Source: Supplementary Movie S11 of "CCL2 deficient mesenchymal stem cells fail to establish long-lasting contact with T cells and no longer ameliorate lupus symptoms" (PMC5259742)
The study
The authors give MSCs to lupus-prone MRL.Fas lpr mice, and use time-lapse imaging in culture to examine how MSCs and T cells from these mice interact, including the role of the chemokine CCL2.

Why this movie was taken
It is one of two movies (S11 and S12) in which human bone marrow MSCs and MRL.Fas lpr mouse T cells were mixed in one dish, so that they start close together. One condition is control MSCs, the other CCL2-knockdown MSCs; this one is probably the control, but the file does not say. Single panel, phase contrast with tracks drawn on top. In the matching mouse MSC experiment, MSCs were labelled with CMTMR (red) and T cells with CFSE (green); the meaning of the red and green tracks here is not stated. The text gives one image every 2 min for 3 h; the printed clock appears to run from 0 to 2 h. Scale bar 70 µm.

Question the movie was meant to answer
How do T cells move and behave around human MSCs when the two are placed together?

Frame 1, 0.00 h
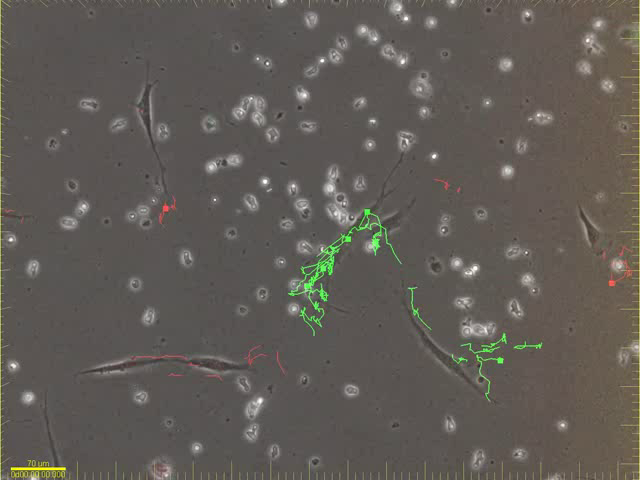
Two very different cells share this dish. The human MSCs are the few large, flat, phase-dark spindles, anchored to the substrate and extending thin processes tens of micrometres long. The MRL.Fas lpr T cells are the many small, phase-bright bodies around them; defective Fas lets such lymphocytes accumulate in these mice. Activated T cells crawl by pushing actin at a leading edge and contracting myosin at the rear, and chemokines can bias that crawling. MSCs secrete CCL2, which T cells bearing CCR2 can sense; drawing them close would expose them to short-range suppressive signals. The experiment asks whether T cells gather and linger near MSCs, and whether that depends on CCL2.

At the start, many T cells are already elongated or irregular, suggesting polarised, motile cells, while others are round and halo-bright, probably resting, loosely attached or dying. Several crowd against the central MSC and a pair sits at the tip of its long process. Because the cells were mixed, this could be chance placement as easily as attraction. The tracks appear already drawn at time zero, so they probably show whole paths to come. One set follows the central and lower-right MSCs, a second set the other MSCs. The lower-left and lower-right MSC bodies carry weak, opposite fluorescent tints that match their track sets, so the tracks probably sort T cells by which of two labelled MSC populations they touch. Control and CCL2-knockdown MSCs may therefore share this dish, though nothing says which is which.

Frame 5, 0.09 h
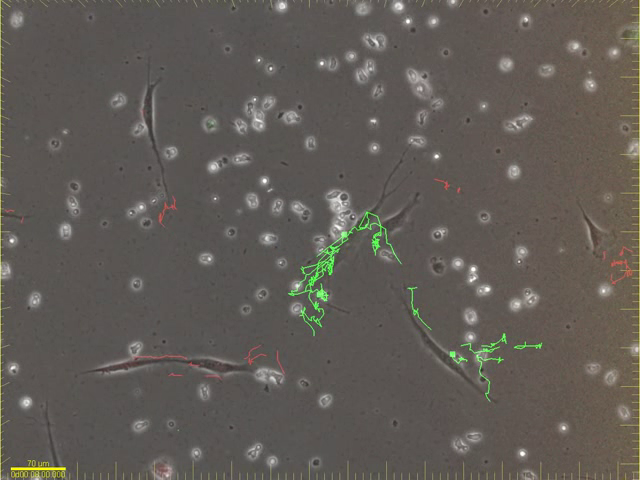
The T cells are actively crawling, while the MSCs stay anchored with little change in shape. By the printed clock, eight minutes have passed, and several T cells have shifted by one or more cell lengths, a few µm per minute, turning and changing shape as they go. That fits amoeboid actomyosin motility rather than drift, because many round, halo-bright neighbours barely move. One round cell beside the central MSC elongates, so at least some round cells are resting rather than dying.

Contacts with MSCs form and break. The group against the central MSC becomes more compact as a nearby T cell joins it, and T cells now touch the tip of the lower-left MSC. Of the pair at the central MSC's process tip, one moves away and one remains. T cells away from MSCs also meet and rearrange, so T cell–T cell adhesion may contribute to clustering. Random encounters followed by retention would explain this as well as CCL2-guided approach; longer dwell times would favour retention.

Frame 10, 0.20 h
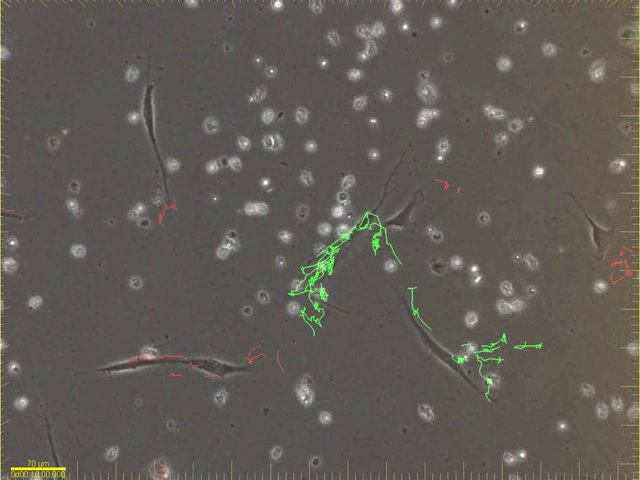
The T cells are sampling MSC surfaces, with contacts lasting from minutes to the whole 10 min interval by the printed clock. The tight group against the central MSC first stretches into a chain, then loosens as members separate and round up. Several still lie along the MSC's edge, so the earlier compaction was temporary. The remaining T cell at that MSC's process tip crawls off. At the lower-left MSC, the T cells at one end move away, another touches the underside and leaves within minutes, and one on the upper edge stays close while shifting along it. Others have reached the lower-right MSC.

This mix suggests weak, reversible adhesion, perhaps through integrins and ICAM-1/VCAM-1, with some T cells held longer than others. Arrivals and departures do not by themselves show CCL2 guidance. T cell pairs also form and split away from MSCs, so some sticking is independent of MSCs. The rounding is probably a pause in motility, since death would require lasting immobility.

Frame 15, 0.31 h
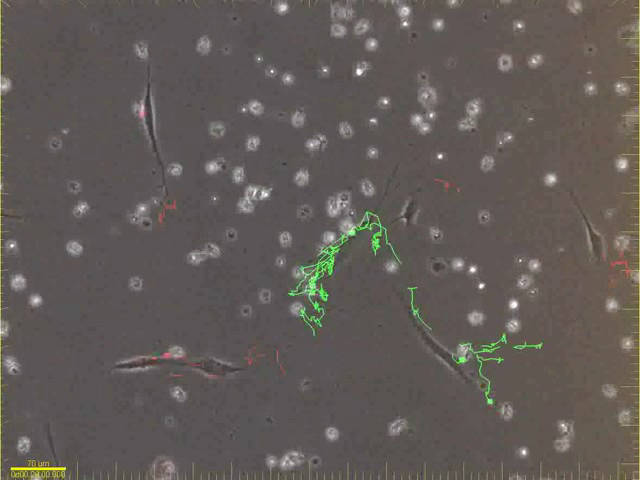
T cells are now spending longer at some MSC surfaces while others pass through. Over ten minutes by the printed clock, several stay along the central MSC's upper flank, where the loosened group partly draws together again, and one remains against the lower-right MSC. Holding on need not stop crawling: the T cell on the lower-left MSC moves along its upper edge by roughly 36 µm, nearly 4 µm/min, without letting go. Adhesions that form at the front and release at the rear would allow this. The T cell near the lower-right MSC's far end leaves past the tip.

The MSCs are less static than before. The short one beside the central MSC pulls in its extensions to a compact body, the lower-left MSC draws in its left tip by about 18 µm, and the right-hand one becomes a narrower spindle, probably by actomyosin contraction and adhesion turnover; nothing shows that T cells trigger this.

Away from MSCs, a T cell pair gathers neighbours into a small cluster, so T cell–T cell adhesion still competes as an explanation. Retention at MSCs looks better supported than directed approach.

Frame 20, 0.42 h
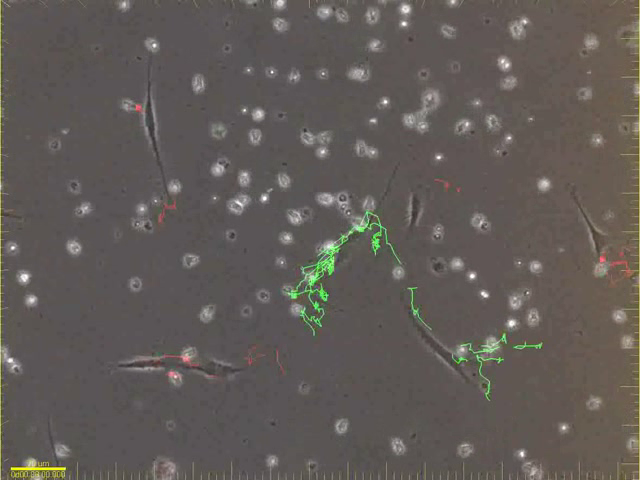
T cells keep exchanging on the MSCs, but the contrast with T cell–T cell contacts is getting clearer. Over ten minutes by the printed clock, the small cluster away from MSCs breaks up into a pair and single crawlers, whereas T cells remain along the central MSC's flank. One there hardly changes place, while another creeps up to the MSC's bend and slows. This weakens T cell–T cell adhesion as the main cause of lingering, though some T cells do leave the central group.

Elsewhere, a T cell reaches the underside of the lower-left MSC early and stays, and another docks at the right-hand MSC's end. At the upper-left MSC, a T cell holds its flank, then stretches outward with one end still near it, probably releasing its last adhesions. The short MSC re-elongates, so its earlier retraction was reversible.

Marks appear on T cells as they dock, so the tracks probably select contacting cells and cannot by themselves show CCL2-guided approach.

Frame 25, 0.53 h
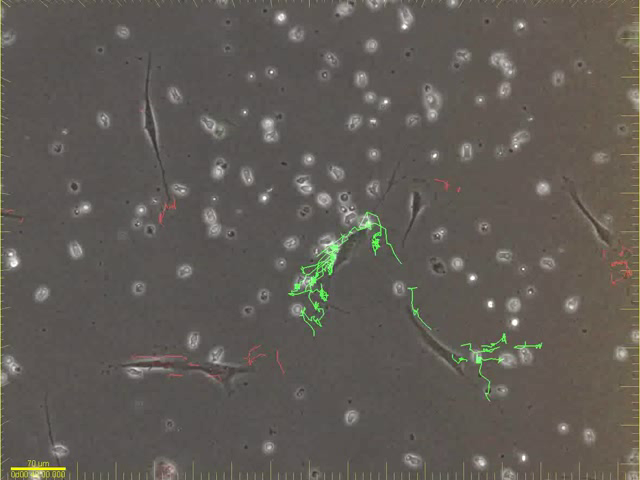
T cells are letting go of the outer MSCs while the central MSC keeps its group, so retention seems to differ between individual MSCs. By the printed clock, about ten minutes have passed. The T cell stretching off the upper-left MSC is now clear of it, supporting adhesion release, and the T cell docked at the right-hand MSC leaves within minutes. One also leaves the lower-left MSC's upper edge, though another now lies close to that edge.

At the central MSC, T cells persist along the flank and at the bend. A newcomer crawls roughly 45 µm to the flank in about six minutes, then stays. Its fairly direct path would fit chemotaxis, but one such approach could be chance. Local differences in adhesion molecules or secreted chemokine could explain the uneven holding, as could neighbouring T cell density.

Away from MSCs, three T cells huddle for several minutes, then separate. The short MSC extends a longer tail, continuing its re-spreading.

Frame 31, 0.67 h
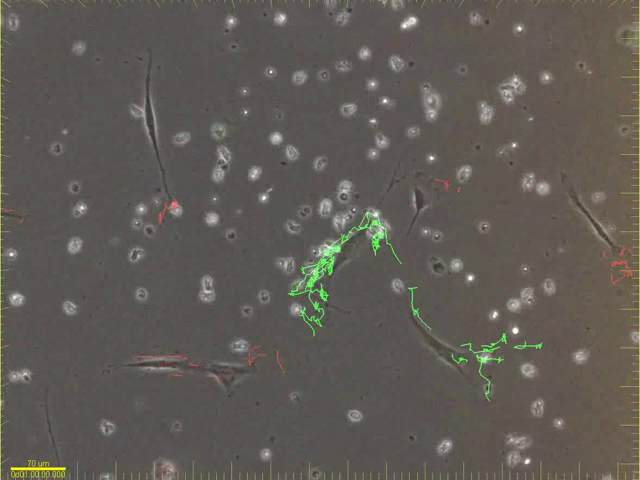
T cells are now taking up new positions at the central MSC's bend, and an outer MSC regains contacts. Over about 12 minutes by the printed clock, T cells above the bend crawl down to it, and some end up on its far side while others remain along the flank. Holding therefore continues alongside local rearrangement, as expected from weak adhesions that re-form as T cells crawl. Short-range chemokine sensing could help, but so could simple crowding of T cells beside this MSC.

A T cell docks at the upper-left MSC's tip and stays for at least six minutes, and another reaches its flank. The earlier losses from outer MSCs were thus turnover, not lasting failure to hold cells. At the lower-left MSC, the T cell that had settled on the underside crawls away.

One T cell stays near the lower-right MSC's end as neighbours disperse. Away from MSCs, T cells form a brief chain and a new cluster, so T cell–T cell adhesion still contributes.

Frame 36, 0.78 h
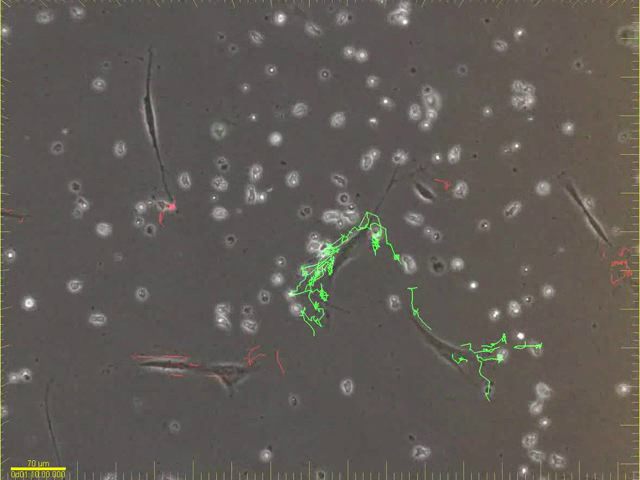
T cells keep trading places around the central MSC. Over ten minutes by the printed clock, one crawls from the bend down the far side and off the MSC, covering about 60 µm (6 µm/min), while a neighbour stays at the bend and others hold the flank. Retention is thus selective; differences in integrin activation or chemokine receptor level could explain it.

Just above the flank, separate T cells draw together into a compact row. Attraction to the MSC could do this, but so could mutual adhesion: far from any MSC, another T cell cluster tightens and lasts the whole interval. That weakens my earlier argument that T cell–T cell contacts are too brief to explain lingering.

At the outer MSCs, contact stays brief: the upper-left MSC's flank is cleared, and the T cell near the lower-left MSC's upper edge moves off. The short MSC pulls its tail in again and becomes compact, so its spreading cycles, probably through contraction and adhesion turnover.

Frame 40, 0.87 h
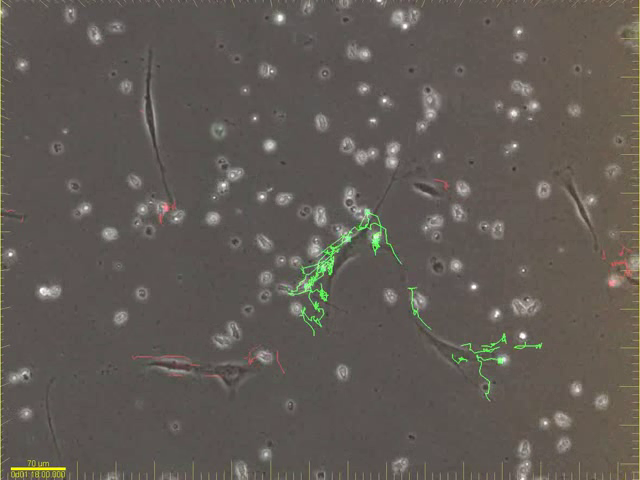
T cells are passing from one MSC to another. Over eight minutes by the printed clock, the T cell that left the central MSC's far side crawls about 50 µm (6 µm/min) to the near tip of the lower-right MSC and settles alongside it for the last few minutes. Departure was therefore not a loss of ability to adhere; the cell still sampled other surfaces. Chemokine from the second MSC could have steered it, but this neighbour also lay directly in its path.

The row above the central flank breaks up: one T cell reaches the bend while another stays outside, as individual choices would predict, rather than a group moving together. A cell just beyond the bend remains held, and one at the process tip rounds up as another joins it.

A T cell docks at the lower-left MSC's right-hand end and stays. The distant T cell cluster disperses and another forms elsewhere, so mutual adhesion is also reversible.

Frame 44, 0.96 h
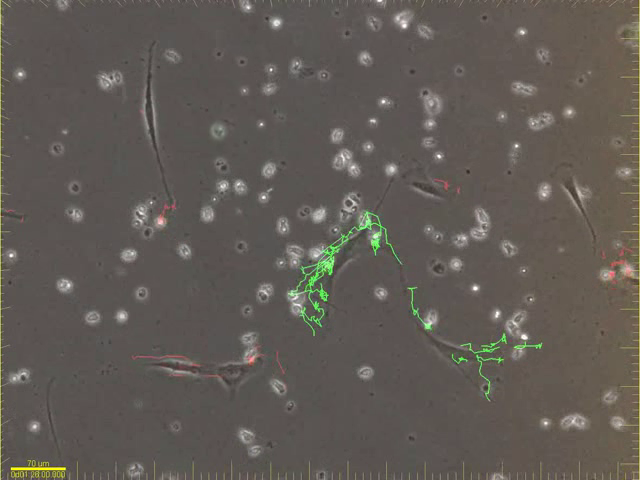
T cells are turning over at the MSC tips while a few on the central MSC stay held. Over eight minutes by the printed clock, the T cell docked at the lower-left MSC's right-hand end crawls off, and two neighbours approach; one takes up almost the same spot. Repeated use of one place suggests locally favourable adhesion or chemokine, although both cells started nearby.

The T cell that reached the lower-right MSC was not yet settled, as I wrote. It creeps roughly another 28 µm in about four minutes, then halts at the tip. Such an abrupt stop fits stronger adhesion, perhaps through integrins, though a spontaneous pause would look the same.

At the central MSC, the T cell beyond the bend barely moves and another holds the bend, while T cells gather at the flank's lower end. Just above the bend, others tighten into a cluster, so T cell–T cell adhesion may still help keep cells nearby. Holding is not special to the central MSC: below the right-hand MSC, at the margin of the field, two T cells stay against the edge of a further MSC that is only partly in view.

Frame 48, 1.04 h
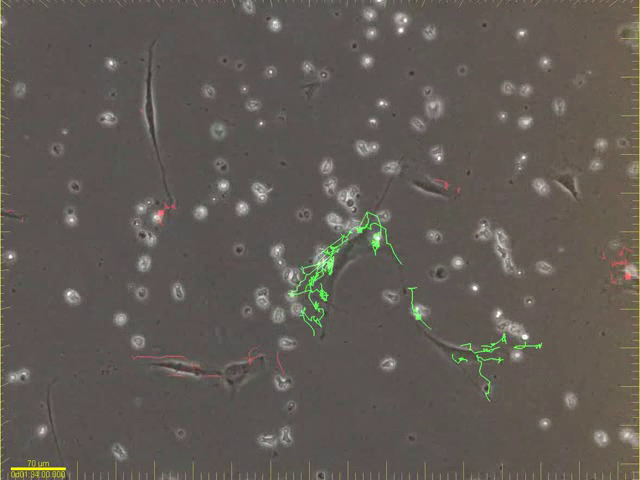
An MSC is now the fastest-changing cell. Over eight minutes by the printed clock, the right-hand MSC pulls in its long tail and goes from a spindle to a compact wedge less than half as long, with most of the shortening within about four minutes. Tail adhesions probably gave way under actomyosin tension; a T cell lies nearby, but nothing shows it caused this.

The T cell at the lower-left MSC's right-hand end crawls past the tip and away, about 55 µm (7 µm/min), and its neighbour passes by without docking. This weakens my suggestion that the spot is especially adhesive. At the lower-right MSC, the T cell that halted stays several minutes, then shifts roughly 15 µm back along the process, so its stop was a pause.

The T cell beyond the central bend stays held, as does one beside the upper-left MSC's tip, while one peels off the flank's lower end. Away from MSCs, T cells link into a chain.

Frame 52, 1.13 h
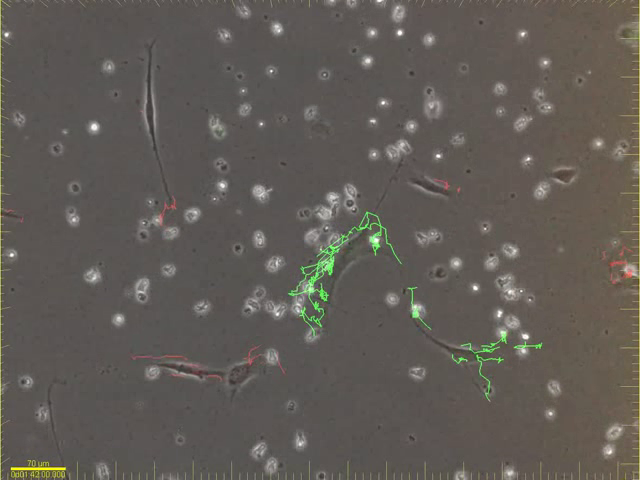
T cells are now reloading MSC ends. Over eight minutes by the printed clock, two T cells lying between the central and lower-left MSCs go opposite ways: one crawls about 30 µm to the central MSC's lower end, the other about 50 µm (7 µm/min) to the lower-left MSC's right-hand tip. A third docks at that MSC's far left end and stays about four minutes. Such divergent choices suit short-range sensing of the nearer MSC or random search, more than one shared CCL2 gradient.

At the central MSC, T cells above the bend line up into a column, reach the flank, then fan out beside it, while others crowd its lower part. The T cell beyond the bend stays held, as does the one at the lower-right MSC's near tip. The T cell beside the upper-left MSC's tip shifts a short way off, and another rounds up in its place about 23 µm beyond the visible tip. Long retention there is thus reversible, and this pausing place does not need contact with the MSC.

The T cell chain away from MSCs loosens. The right-hand MSC contracts further, into a small spindle.

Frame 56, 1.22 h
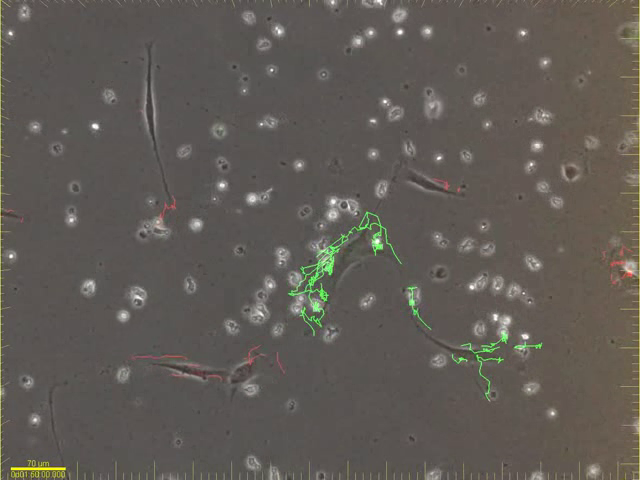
The right-hand MSC now gives up most of its remaining spread. Over eight minutes by the printed clock, it goes from a small spindle to a rounded, brighter-edged body, mostly in the last four. Continued adhesion loss under cortical tension would do this; entry into mitosis, detachment or early death are all possible, and no T cell is pressed against it to explain it.

T cells, meanwhile, use MSCs as tracks. One leaves the pair at the central MSC's process tip and crawls about 50 µm (6 µm/min) down beside the process toward the body. Another rounds the lower-left MSC's right-hand end to its underside, while the one at its far left crawls away. Following a surface this way fits contact guidance or short-range cues, and needs no long-range CCL2 gradient.

The T cell beyond the central bend remains held, but the one at the lower-right MSC's near tip slides roughly 20 µm outward. Above the bend, T cells merge, file toward the flank, then separate.

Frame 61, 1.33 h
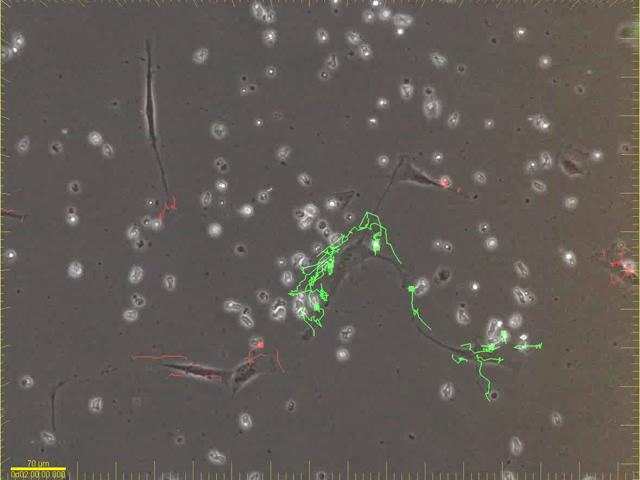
The right-hand MSC re-spreads, so its rounding was a reversible contraction rather than mitosis, detachment or death. Over ten minutes by the printed clock it flattens into a dark, angular cell, mostly in the second half, presumably by renewed actin protrusion and adhesion.

The central MSC is moving as well. Its bend draws toward the concave side by about 6 µm and an arm becomes visible reaching toward the lower-right MSC. The T cell beyond the bend shifts about 4 µm the same way, so it probably adheres to the MSC itself.

Other T cells still combine brief sampling with selective retention. One lands on the short MSC, crawls along its upper edge and slows near the end within about six minutes. Another reaches the lower-left MSC's right-hand end, while the cell on that MSC's underside has gone. The T cell at the lower-right MSC's near tip slides back, then shifts slightly off to one side. Above the bend, T cells cluster, form a short chain toward the flank and regroup.

Two hours thus support unequal, reversible retention; CCL2's role stays open while it is unknown which MSCs, if any, lack it.

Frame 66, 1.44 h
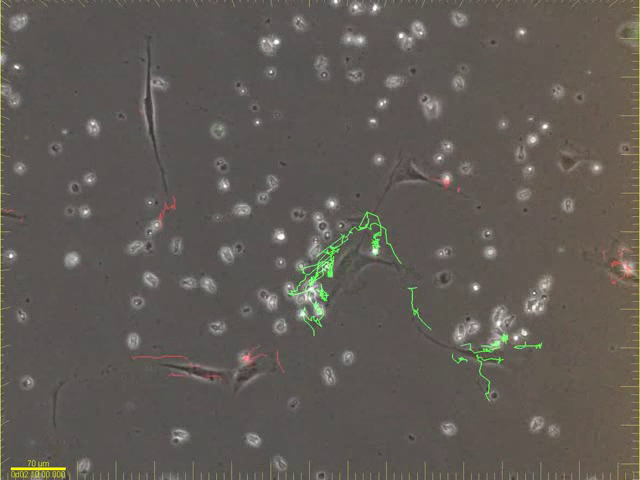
T cells are making firm and fleeting contacts side by side. Over ten minutes by the printed clock, the one near the lower-left MSC's right-hand end creeps roughly 25 µm onto its upper edge. At only about 2 to 3 µm/min, this slow approach suggests engagement with the surface rather than passing by. The T cell at the short MSC's end stays put, whereas one beside the tip of the central MSC's newly spread arm leaves within about two minutes.

The central MSC keeps drawing toward its concave side, and its outer flank begins to peel back. The T cell beyond the bend travels about 8 µm with that receding edge, most of it within two minutes. A cell fixed to the dish would have been left behind, so this one is probably towed by adhesion to the MSC.

On the central MSC's lower flank, a nearby T cell joins a tightly packed group, which then loosens as some edge outward. Other T cells gather just outside the lower-right MSC, touching one another more than the MSC, so proximity alone overstates MSC binding.

The right-hand MSC draws in slightly, so its re-spreading has not settled.

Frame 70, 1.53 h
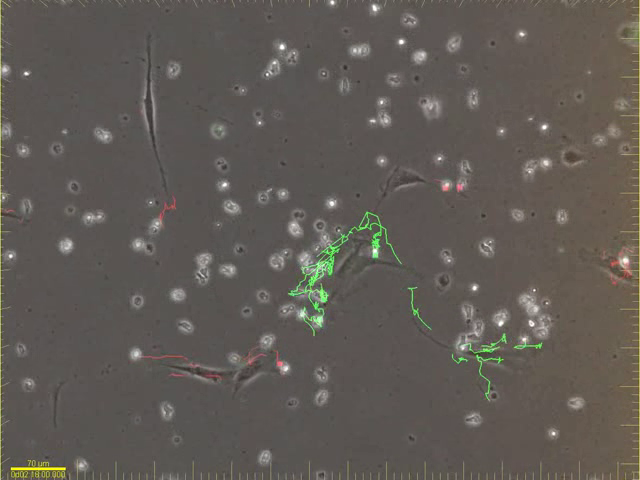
T cells leaving the crowd at the central MSC are redistributing toward the lower-left MSC. Over eight minutes by the printed clock, one crawls about 50 µm (roughly 6 µm/min) to its right-hand end, slows and rounds up in the last two; a second follows but stops just short. Slowing and rounding on arrival fit a stop signal from adhesion. Yet another T cell rounds up and holds for about four minutes while some 20 to 25 µm short of that MSC's visible left tip, so T cells also stop without touching it, and a spontaneous pause explains both. The T cell on its upper edge slides roughly 15 µm without leaving.

The central MSC's outer flank withdraws about another 6 µm. The T cell beyond the bend stays on the bend's edge, but T cells along the lower flank do not follow, so they were probably holding the dish or one another more than the MSC.

The T cell beside the short MSC stays put and gains a neighbour, while one leaves the upper-left MSC's flank. Near the lower-right MSC, the T cell gathering splits: some press against the near tip, others join a cluster farther out. The short and right-hand MSCs draw in again, probably by contraction.

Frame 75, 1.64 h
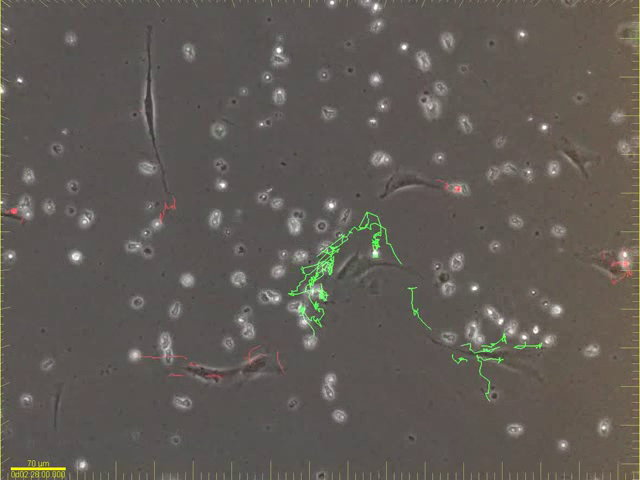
MSCs are pulling away from T cells that had seemed attached to them. Over ten minutes by the printed clock, the lower-left MSC draws in its left tip and lower projection, while the round T cell beyond that end stays put and the gap widens; it is therefore holding the dish. The central MSC's body also slides off its former outer flank and its long thin upper process disappears, leaving several T cells roughly 30 to 40 µm from its visible edge. Only the T cell beyond the bend still sits on that edge.

T cells leave too. The one that rounded up at the lower-left MSC's right-hand end crawls off within about two minutes, so its apparent stop signal was only a pause; the follower turns away, and the one on the upper edge detaches. Meanwhile two T cells crawl about 45 to 60 µm toward the shortened left end and meet there.

The short MSC re-elongates toward the T cells at its end, and the right-hand MSC re-spreads. Near the lower-right MSC, the outer T cell cluster loosens, while several cells remain along the upper edge. MSC movement thus makes and breaks contacts independently of T cell guidance.

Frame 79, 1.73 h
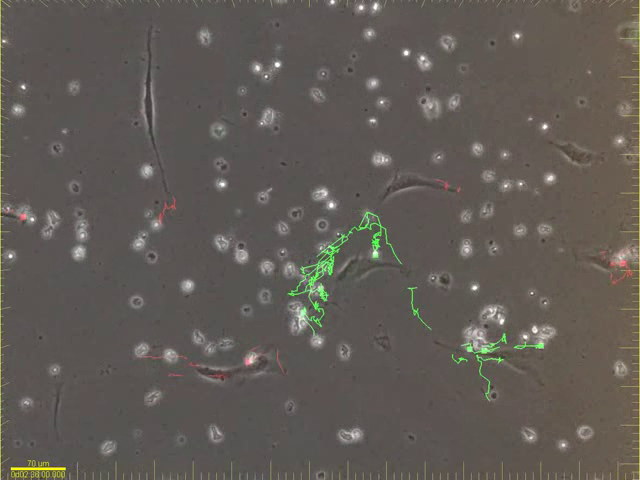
T cells are reloading the lower-left MSC and tightening into groups near others. Over eight minutes by the printed clock, one crawls roughly 25 µm onto the lower-left MSC's upper edge within the first few minutes, then stays. Three more converge just above it but stop short, touching each other more than the MSC. Their shared approach suits a local attractant, yet T cell–T cell adhesion, or the first cell drawing others, would look similar. Of the pair at its left end, one rounds up in place and the other crawls away.

Two T cells join the group beside the central MSC's lower flank, which stays compact although the MSC's visible edge has withdrawn from it; mutual or dish adhesion must do some of that holding. At the lower-right MSC, the loosened outer cluster re-forms as neighbours pack in behind cells at the edge.

Below the right-hand MSC, the MSC at the field margin reaches farther into view with T cells still lying on it, so long holding is not confined to the central MSC.

The T cell long held at the short MSC's end lets go although that MSC stays extended, so release does not need MSC retraction. The T cell beyond the central bend remains held. The right-hand MSC lengthens again.

